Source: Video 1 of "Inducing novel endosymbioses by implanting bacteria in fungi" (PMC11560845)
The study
The authors use fluidic force microscopy (FluidFM), a hollow sharpened probe driven by pressure, to inject living bacteria into young hyphae (germlings) of the fungus Rhizopus microsporus, and follow both partners afterwards. The fungal cell wall is softened with enzymes before injection.

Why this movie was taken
It is the proof-of-concept test with a natural pair. Mycetohabitans rhizoxinica, a bacterium that naturally lives in the fungal cytosol, is injected into R. microsporus strain EH, its natural host strain. Grey is bright-field; green is GFP in the bacteria (a 2D projection of a z-stack or a single z-section, contrast-adjusted). The large dark shape is the FluidFM probe, with the germling attached; the germling is later moved to a dish of recovery medium. The movie is a montage of z-stacks, time-lapses and recordings of the computer screen, so view, magnification and time step change. Printed time is hh:mm:ss after injection; the first frame reads 00:01:00, with a 10 µm scale bar. The last frame is a screen recording without a printed time after injection.

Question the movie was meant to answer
What happens to the fungus and to the injected bacteria after injection, and where are the bacteria over time?

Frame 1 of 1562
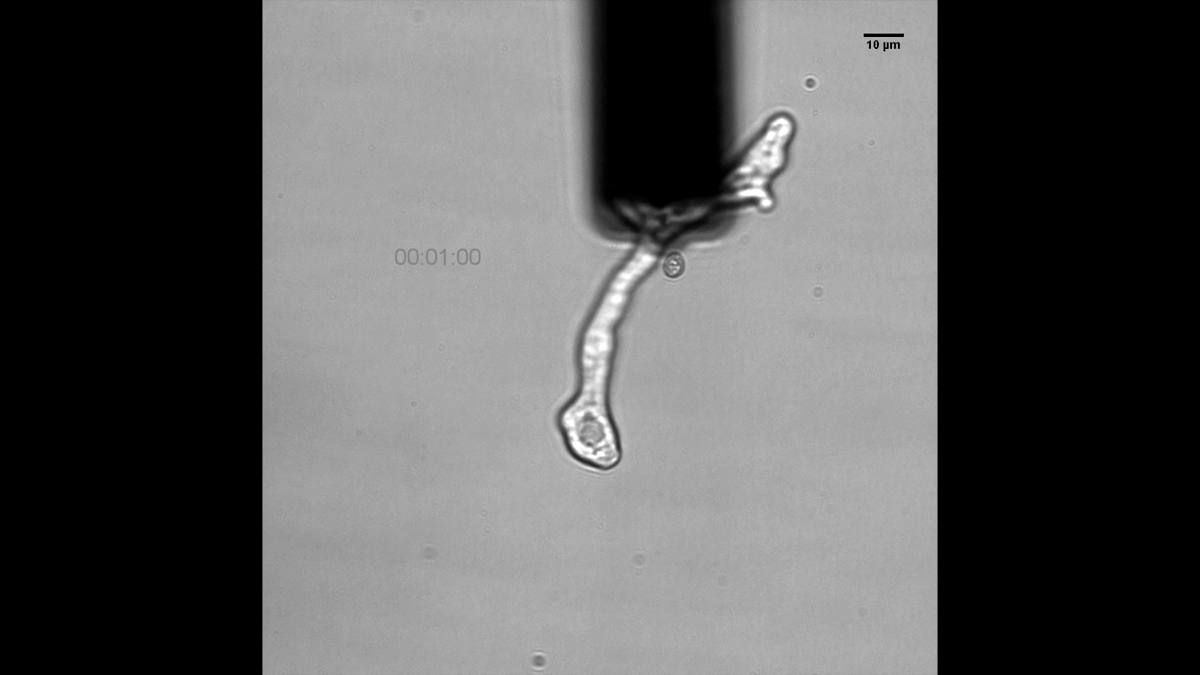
The germling of Rhizopus microsporus is a young fungal cell, normally a multinucleate, largely septum-free tube whose wall holds turgor while the tip extends. Mycetohabitans rhizoxinica normally lives in its cytosol, dividing there and, in the established symbiosis, supplying toxin precursors and controlling host sporulation. Bacteria usually enter by locally softening the wall with their own secreted enzymes and effectors; here enzyme pretreatment and a pressurised probe bypass that step. The experiment therefore asks whether the fungus survives a puncture through wall and membrane, and whether its natural partner persists, spreads and multiplies once delivered.

One minute after injection the germling is still held on the probe, and it has not collapsed: the hypha, nearly 60 µm long below the probe, keeps a continuous outline and bright, granular contents out to its swollen end, where a round inclusion, probably a vacuole, sits. A second arm with a swollen end emerges on the probe's other side. This argues against massive cytoplasmic loss, though the wound itself is hidden. A round body beside the puncture region could be leaked cytoplasm or a spore; one frame cannot decide. No GFP signal is visible, so this view does not yet show where the bacteria are.

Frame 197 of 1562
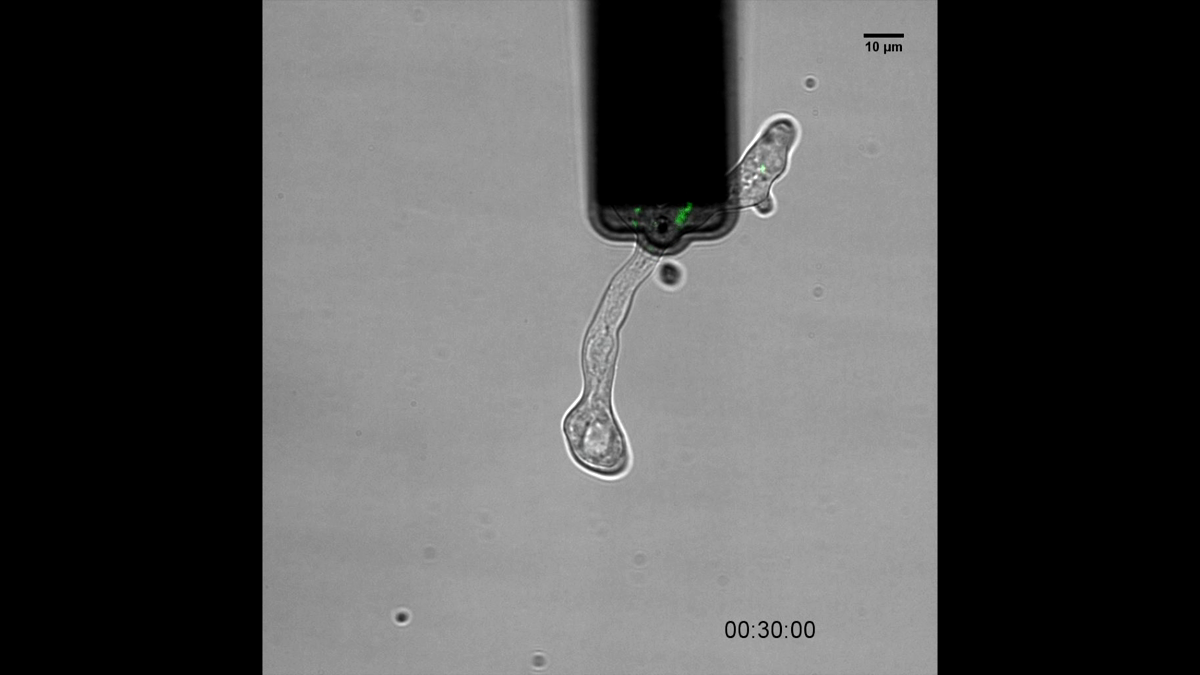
The germling has received the bacteria, and some have begun leaving the delivery site. As focus moves through the cell within the 1-minute stack, GFP reveals a bright clump beneath the probe, so its absence in my first note was a focal-plane effect. From 5 minutes a smaller group lies apart from the main clump. One signal enters the short arm at about 11 minutes and persists there to 30 minutes. Another enters the long arm by 15 minutes and moves about 10 µm toward the swollen end by 18. At 22 minutes a faint spot, possibly the same bacterium, shows inside the swollen end beside the vacuole-like inclusion, then is lost, by movement or by leaving focus.

Scattering in opposite directions shows that the cytosol is continuous from arm to arm, with no wall yet closing off the swollen end. Cytoplasmic flow, the fungus's motors or bacterial motility could each carry them. Nothing here requires division, and bacteria under the probe could still be outside the fungus.

The fungus holds its contents. Its long arm, slightly shorter at 8 minutes than at 1, extends several µm by 30 minutes, and the short arm does so faintly. Recovering turgor or early growth is plausible; bending could also contribute.

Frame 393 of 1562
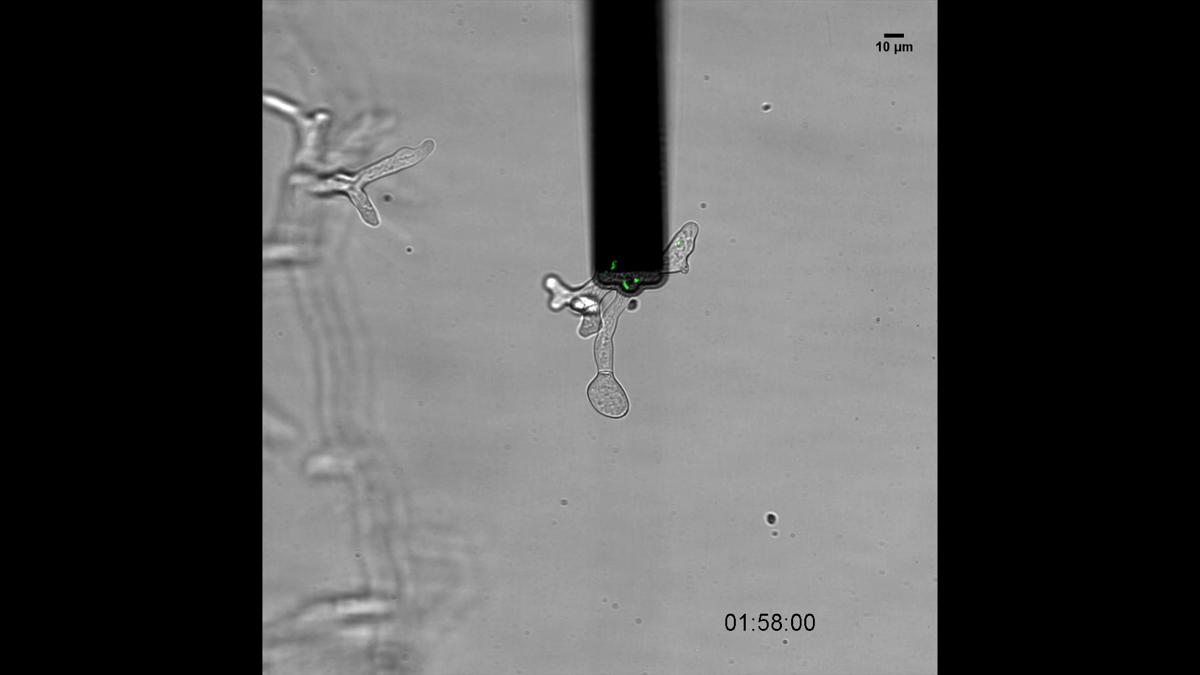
The fungus seals off its swollen end and returns to polarised growth from a new site. A cross-wall, probably a septum, is absent from the neck at 41 minutes, faint by 45 and distinct by 48. Healthy R. microsporus rarely makes septa, although it does around symbionts lacking certain effectors, which are then trapped and die (PMC10746252); wounding or enzyme treatment is an equally possible trigger here. Behind the wall the swollen end loses its large inclusion, becomes evenly granular and starts to round up. A new hypha emerges beside the probe by about 1:00 and branches to roughly 25 µm by 1:58, which requires turgor and directed wall delivery, so the wound must be functionally sealed.

Bacteria are on both sides of the wall. A signal runs about 20 µm down the long arm to the neck within a minute at 35-36 minutes and is back about 10 µm up the arm at 40. A very faint spot lies inside the swollen end at 46 minutes, and a clear one roams there from about 1:05 to 1:49. Because GFP also appeared there before the wall formed, enclosure during septation is the simplest explanation. In the arm, signals shuttle back and forth over some 15 µm until 1:43, which steady one-way flow would not produce. One reaches the base of the new hypha at about 1:26. The main clump breaks into several groups, which does not establish division.

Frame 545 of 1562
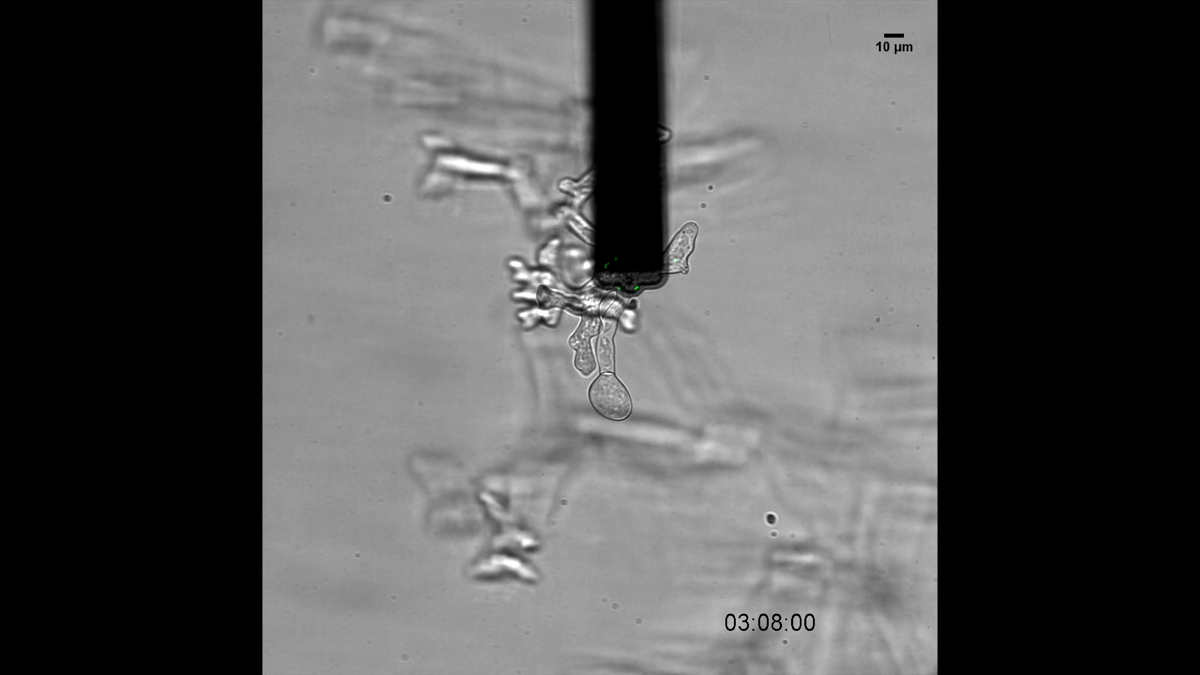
The fungus now puts its tip growth into several new branches near the probe, while its original arms barely extend. The new hypha beside the long arm lengthens by roughly 20 µm over 70 minutes, slow and lobed, and the branches nearby fork repeatedly. Such frequent tip splitting may reflect walls still recovering from enzyme softening; neighbouring fungi also branch in short forks, so injection need not be the cause. A neighbouring mycelium shifts bodily against this germling between 2:10 and 2:22, so some branches higher along the probe belong to it.

The sealed swollen end is also active: it has widened from about 17 µm at 57 minutes to about 21 µm at 3:08 and its cytoplasm stays uniformly granular, as in a spore taking up water and building wall before it germinates. The small GFP signal inside keeps moving, near the septum from 2:01 to 2:12, on the far side soon after, and holding one place from 2:53 to 3:07. Normally one spot is seen at a time, so one bacterium or a tight pair is probable. GFP also appears intermittently in the short arm up to 3:08 and briefly at the base of a new branch near 2:48. Signal beneath the probe weakens; bleaching, focus or bacterial loss could explain that, and net multiplication is not evident.

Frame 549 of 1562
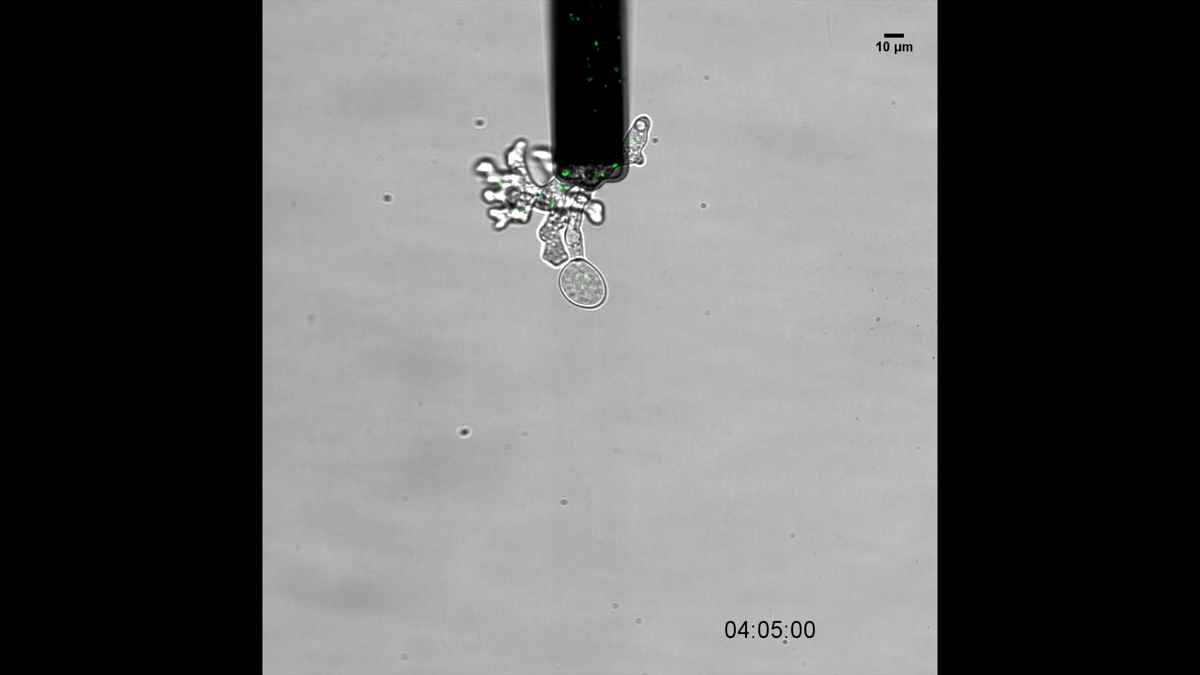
The germling stays intact after being separated from its neighbours, and its growth is now mainly swelling rather than tip extension. The surrounding mycelium is gone by 4:05, along with the branches higher along the probe, which fits their having belonged to it. The branched cluster and short arm have barely extended in 55 minutes, and the visible arms look slightly foreshortened, perhaps through tilt. The swollen end looks rounder and about 23 µm wide against 21 µm at 3:08; tilt may contribute, but it continues the earlier widening and fits a compartment building turgor and wall before choosing a growth site. Round inclusions, probably vacuoles, stand out at the short arm's tip and near the septum on the arm side, as often seen in stressed or ageing hyphae.

GFP-labelled bacteria appear at the probe tip, well out among the new branches, in the short arm and, as one compact spot, in the swollen end. A deeper projection could reveal cells missed at 3:08, so the higher count does not establish division. Signals in the branches suggest that bacteria have been carried into newly made cytosol. Other spots lie along the probe itself, probably uninjected bacteria still inside it, so signal there cannot be assigned to the fungus.

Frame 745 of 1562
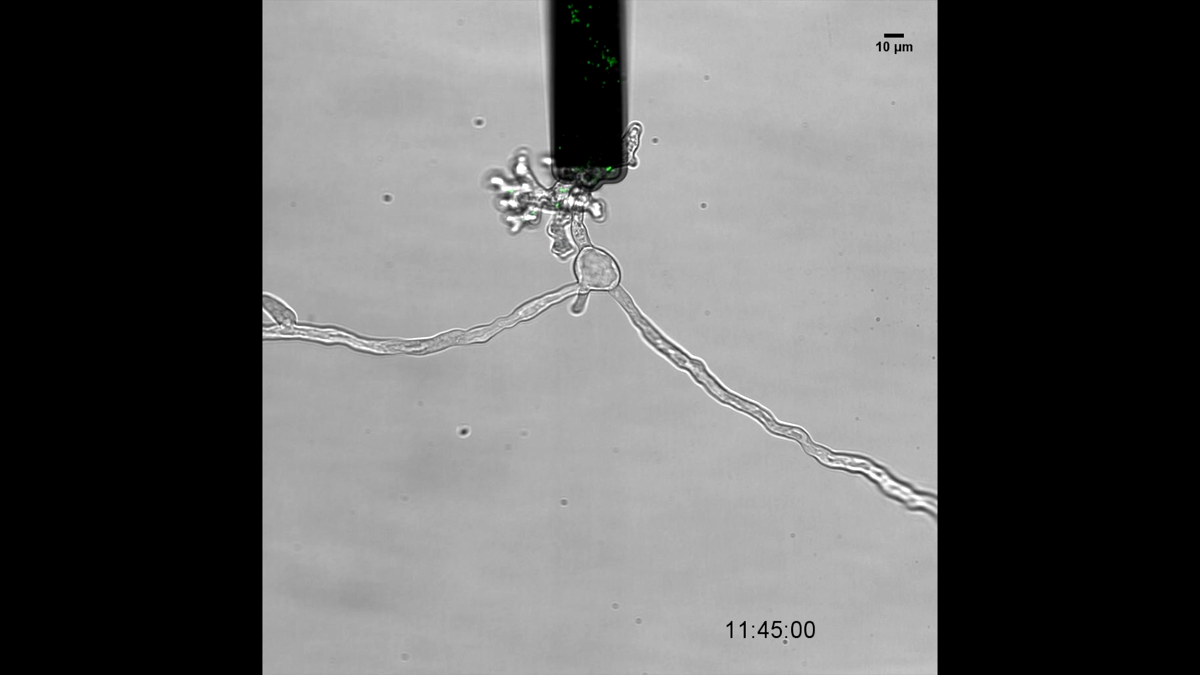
The fungus resumes vigorous polarised growth from the swollen end beyond the septum, probably the original spore body. No tip shows at 4:25, but by 4:35 a broad hypha and smaller outgrowths have emerged. The broad one averages about 2.6 µm/min to 5:45, is about 150 µm long by 5:25 and reaches the field edge by 6:15. A second creeps until 7:45, then speeds up, leaves the field by about 9:55 and carries a side branch by 11:45; a third stops as a stub. The swollen end shrinks and its contents coarsen, then pale, as if vacuoles replaced exported cytoplasm.

The bacterial signal in this compartment roams rather than drifting one way: at the broad hypha's mouth at 4:55, in the stub at 5:25, at the mouth again at 8:25-8:35, then back toward the septum, now brighter and elongated. At 9:35 there are two spots, one at the mouth and one about 30 µm along the broad hypha. At 10:05 two spots lie about 180 and 220 µm along it, and by 10:15 both are out of view. The fungus thus exports bacteria into new growth, faster than its tip was seen to advance.

In the branched cluster, by contrast, several GFP spots keep their places for hours and growth is negligible. Cytoplasm there is probably stalled, so the septum may separate a viable compartment from a damaged one.

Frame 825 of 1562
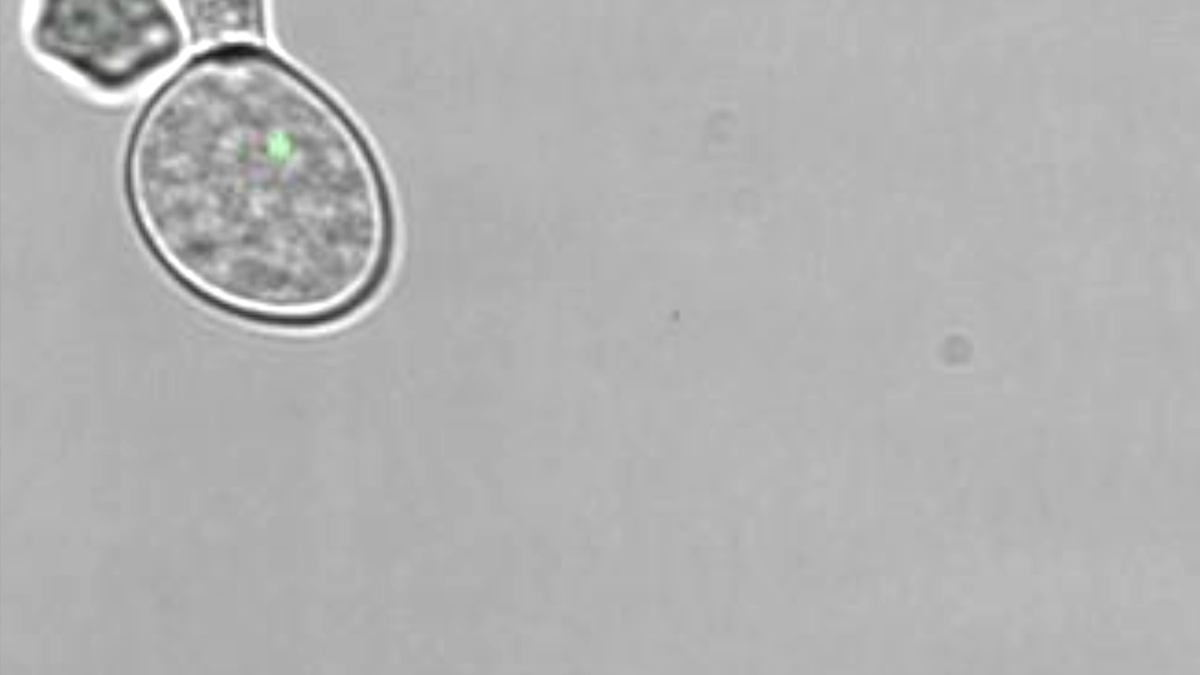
The fungus keeps both long hyphae alive to 14:45, but what moves in this field is mostly the whole network, not new tips. The two hyphae swing around the swollen end in the same rotational sense, and the side-branch junction is drawn closer to it. Probably the mycelium outside the field pushes on these flexible tubes as it extends. Rounded, vacuole-like inclusions mark the swollen end, while the cluster and stub barely change. After the export at 9:35-10:05 no GFP is seen again in the swollen end or the visible hyphae, so no bacterium is seen returning through this stretch.

The movie then cuts to a magnified replay beginning at 4:05, before any tip has emerged. The swollen end's cytoplasm is finely granular and fills the cell, a reserve later available to the outgrowing tips. A dense cross-wall closes its neck, yet one compact GFP spot, 2-3 µm across, lies within its outline. This is the compartment in which a small signal roamed since the septum formed. One spot could be one bacterium or a tight pair.

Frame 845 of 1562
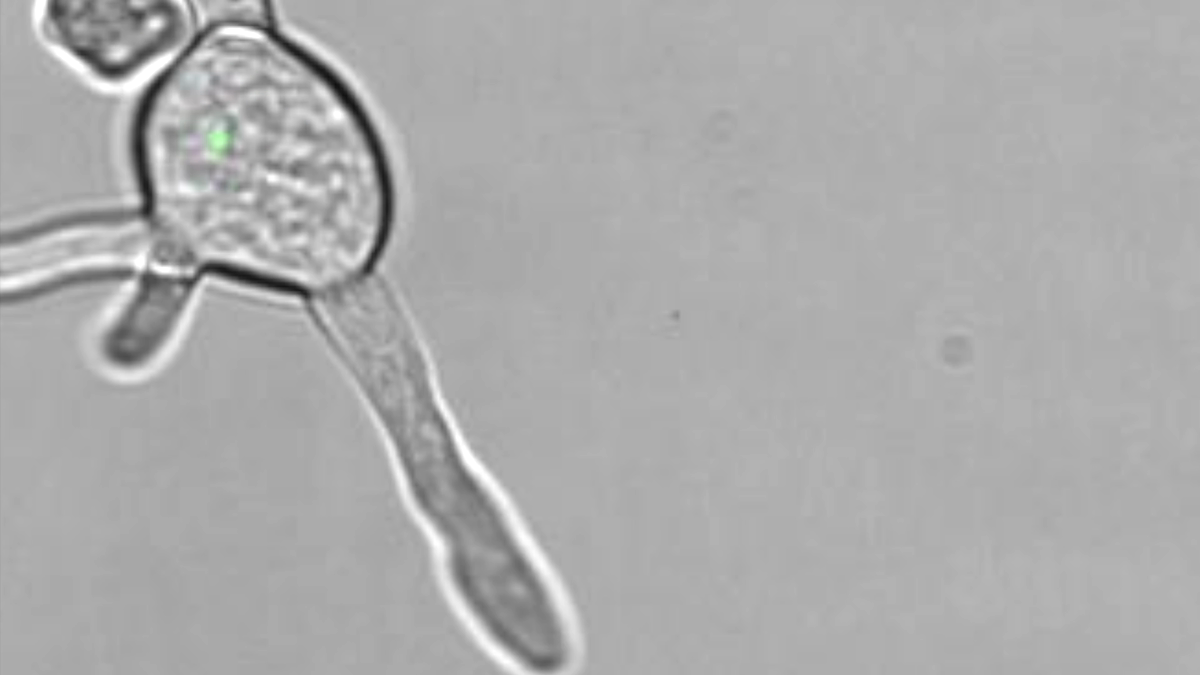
The swollen end breaks symmetry and germinates at the pole opposite its cross-wall, the replay of what the wide view showed from 4:05 to 4:45. Its outline barely changes until 4:25; at 4:35 it has one broad hypha and, beside it, a pair of outgrowths. The broad hypha grows from about 15 to nearly 40 µm in the next ten minutes, about 2.4 µm/min; one of the pair runs out of view, and the other remains short. This probably reflects vesicle and wall-synthesis machinery becoming concentrated at a few turgor-driven tips. The broad hypha's tip stays dense while its base looks finer and paler, consistent with cytoplasm being carried forward. The cross-wall now bows toward the old arm, which would fit higher pressure on the swollen side, although focus has changed too.

One compact GFP spot shifts across the compartment at every ten-minute step but stays within its outline and enters none of the visible new hyphae. It stays about 2-3 µm long with steady brightness, so it has neither visibly stopped outgrowth nor multiplied yet. Moves that change direction while cytoplasm streams into the new tip suggest that bulk export alone does not set its position.

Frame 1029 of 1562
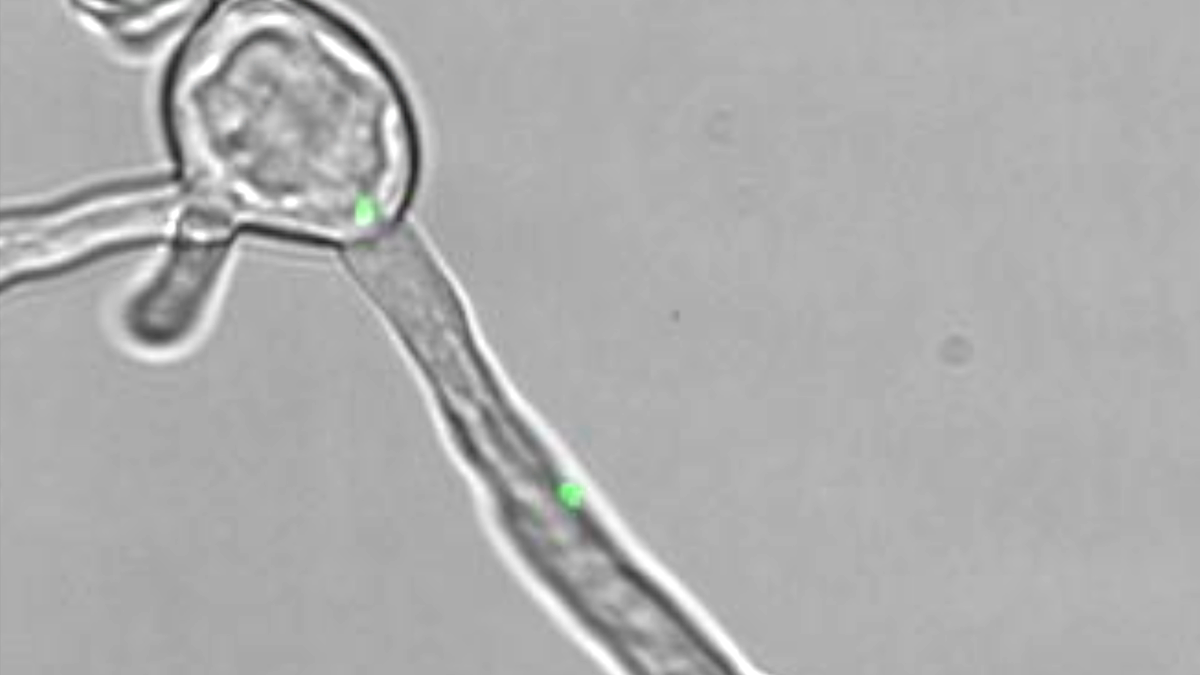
The fungus now moves bacteria from the swollen end into a growing hypha, and the pair that leaves was probably produced inside the compartment. This replay of 4:55 to 9:35 shows a single signal roaming: at the broad hypha's mouth at 4:55, well inside the stub at 5:25, back in the body, at the mouth again at 8:25-8:35, and near the cross-wall from 8:45 to 9:25. Over these hours the signal gains roughly threefold in total GFP, and from 8:45 it is usually longer, up to about 5 µm and two-lobed. At 9:35 it is replaced by two spots of about 3 µm, one at the mouth and one well along the hypha, whose summed GFP matches the elongated signal. Growth and division of one bacterium is the simplest reading, since the septum limits arrivals; two clustered bacteria coming apart, or focus changes, are not excluded.

Visits to the mouth and retreats from it show transport in both directions, not a passive ride toward the tip. Meanwhile the broad hypha grows out of view and the stub stays arrested. The swollen end's fine cytoplasm coarsens and gives way to a large, irregular central body with a clear rim, probably fused vacuoles filling space as cytoplasm leaves. The spot at the exit lies in that rim, as expected for a cytosolic bacterium.

